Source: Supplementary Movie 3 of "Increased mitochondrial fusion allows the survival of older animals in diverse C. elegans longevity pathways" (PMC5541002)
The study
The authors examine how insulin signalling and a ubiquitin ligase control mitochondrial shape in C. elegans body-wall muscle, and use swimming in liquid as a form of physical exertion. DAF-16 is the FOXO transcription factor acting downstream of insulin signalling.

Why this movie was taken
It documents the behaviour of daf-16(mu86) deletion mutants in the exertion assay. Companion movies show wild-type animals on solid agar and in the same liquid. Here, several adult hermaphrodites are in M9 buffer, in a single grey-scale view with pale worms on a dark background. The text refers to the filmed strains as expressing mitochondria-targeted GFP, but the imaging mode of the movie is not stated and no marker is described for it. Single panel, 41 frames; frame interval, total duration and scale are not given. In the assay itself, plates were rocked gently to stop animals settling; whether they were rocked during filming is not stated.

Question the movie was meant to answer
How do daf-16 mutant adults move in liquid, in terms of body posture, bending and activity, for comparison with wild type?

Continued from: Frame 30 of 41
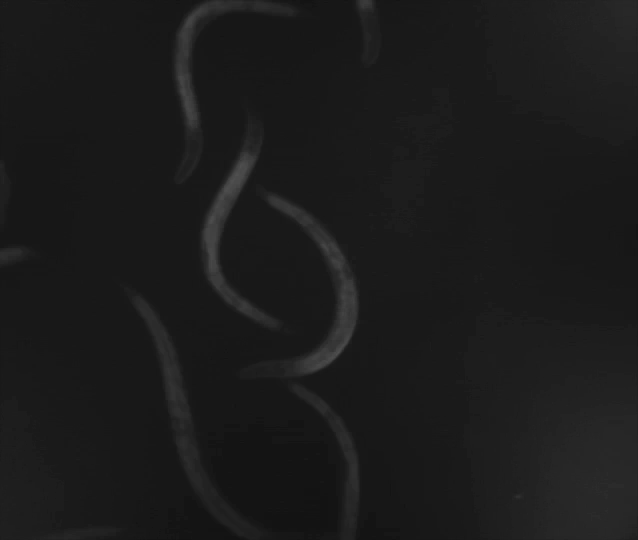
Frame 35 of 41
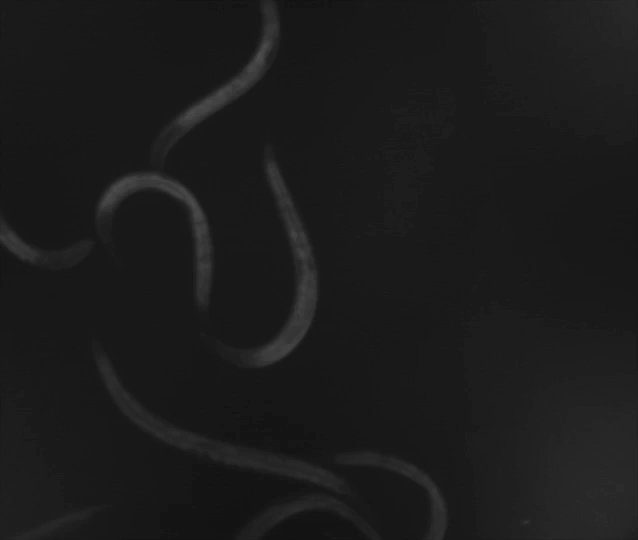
The mutants' motor circuits sustain full-amplitude swimming, but each animal sets its own pace. The neighbour gives a clean sequence: its dim, probable head half reverses first to make an S, the new bend fills the body as the opposite C and shifts tailward, then the head leads a second reversal back to nearly its starting posture. That takes about five frames, against four for the slender worm, which again runs S, C, opposite C and S before forming its present deep hook. The upper and long worms repeat postures after about three, though missed cycles remain possible.

The upper and slender worms have therefore lost their earlier match even though their bodies crossed in view, which weakens my suggestion that contact or flow coupled them. Similar rhythms drifting into and out of step are a simpler explanation.

Another worm enters from the left edge, swinging its blunt front through opposite bends. Strong, coordinated contraction persists without DAF-16, but this clip does not test prolonged endurance.

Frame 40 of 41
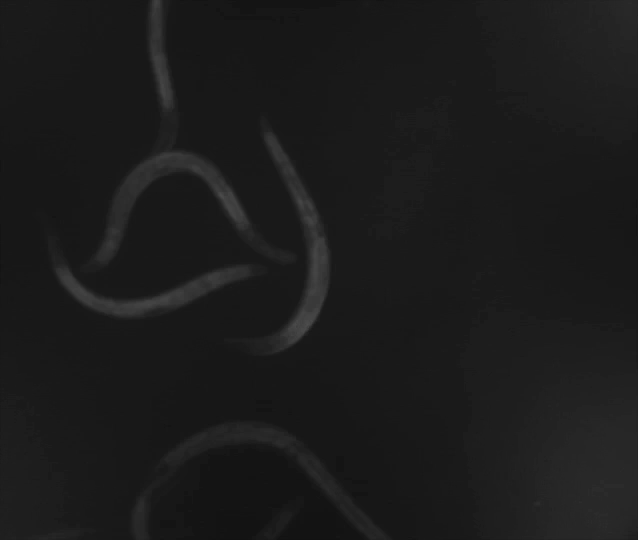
The mutants' strokes now produce clear net travel. The worm entering from the left swims wholly into view, blunt dim end first, and its front advances by more than half a body length while that end swings through alternating bends. Drift is an unlikely cause, since the slender worm shifts by only about a fifth of its length and the neighbour by a tenth. The long worm likewise moved about 0.6 body length toward its dim end over frames 3–24. Dim ends that lead both the bending and the travel are the best support yet that they are heads.

The neighbour again shifts its C tailward, reverses front first, then hooks its head and restores the first C in about five frames. The slender worm takes four frames from arch to arch, yet only three between its last two U postures, so its four-frame cycle is not fixed. The newcomer, lying against it meanwhile, also repeats an arch after three; contact might be adjusting its rhythm, but one cycle cannot show that.

Bends remain deep near the clip's end, without visible fatigue or loss of coordination, though wild-type comparison and longer exertion remain necessary.

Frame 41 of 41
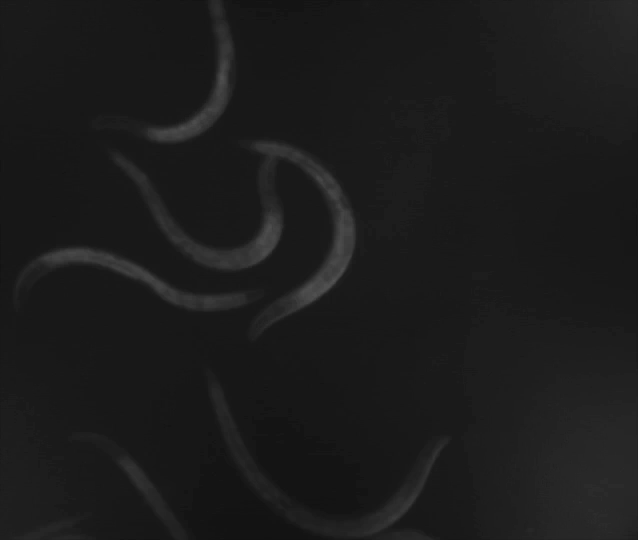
The mutants' motor circuits are still handing contraction from front to rear as the clip ends. The neighbour shows it best: its C moves tailward, so the tail curls over while the translucent, probable head half opens out and starts to curve the other way. In the slender worm the dim, probable head half reverses while the rest keeps a shallow trace of its U, making an S. The top worm's nearly straight visible front becomes a deep bend ending in its pale head.

The newcomer goes from arch to full U in one interval, a switch of contracting side along most of the trunk that sparse sampling only brackets. A worm at the lower edge probably does the same, though crowding there makes its identity uncertain.

Stages still differ between animals, as expected of independent rhythms. DAF-16 is therefore not required for deep, coordinated swimming bends over this clip, but rate and endurance relative to wild type remain unmeasured.

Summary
Swimming in these daf-16(mu86) adults is driven by dorsal and ventral body-wall muscle contracting alternately. From other work, motor neurons set this alternation, and stretch sensing probably passes each bend along the body. Times are frame numbers, since no interval is given.

At frame 1 the animals hold unmatched postures; by frame 6 several have reversed their bends. In frames 7–9, new bends arise in the translucent, probable head half, make a brief S, then fill the trunk as a C. This sequence recurs to frame 41. Curvature traced in four animals lags steadily from the dim end backward, by roughly half a cycle along the body, including the lowest worm, whose whip-like end is a translucent head with one edge lit. Apparent cycles last about three to six frames, though missed cycles are possible. Four animals reach the same stage at frames 24–25 and have separated by frame 30. The long worm (frames 3–24) and a newcomer (frames 35–40) travel dim end first, supporting the head assignment. Bends remain deep at frame 41.

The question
The movie answers largely for posture and activity. The mutants swim actively, with deep C and U bends alternating sides and S shapes between strokes (frames 7–9, 18–20, 24–25), and bends travel from head to tail. In the companion wild-type movie, worms in M9 make the same C and S sequence; one traced wild-type animal cycles in about three frames, with bend depth inside the range of the four mutants (cycles of roughly three to six). No gross defect is therefore evident in these animals. Coils reopen in the mutants (frames 1, 11), and wild-type animals also coil for a few frames. Activity is uneven: the visible tip of a lower-left worm barely moves until it withdraws over frames 21–24. Beat rate and any modest strain difference cannot be judged, because the two movies are not known to share a frame interval and few animals are traceable. Endurance is untested. From other work, daf-16 null mutants are diminished in swim features, especially later in life [PMC4102393], which a short clip would not show.

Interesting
Two animals appear to slow while bending as deeply as before: the slender worm goes from about three to four frames per cycle after frame 14, and the lowest from about four to six after frame 9. The neighbour stays near five and a half throughout, so a change of frame interval is an unlikely cause. Early fatigue, changing drive from the motor circuit or crowding could explain it. Confidence is low because cycles may be missed. Fast filming of isolated worms of both strains for longer would test it.

Four neighbours matched stage at frames 24–25. Three of them had already reversed together at frames 6, 8, 12 and 22, and animals with such different rhythms should coincide now and then, so chance is the simplest reading. Confidence in coupling is low. Filming isolated and paired worms at controlled spacing, without rocking, would test it.

The left-edge worm stayed coiled over frames 24–28 while others kept stroking, then probably uncoiled. Wild-type swimmers coil too, so this need not be a mutant trait. Quiescence, a turn or muscle weakness remain possible; tracking whole animals with muscle calcium imaging, alongside wild type, would separate these.

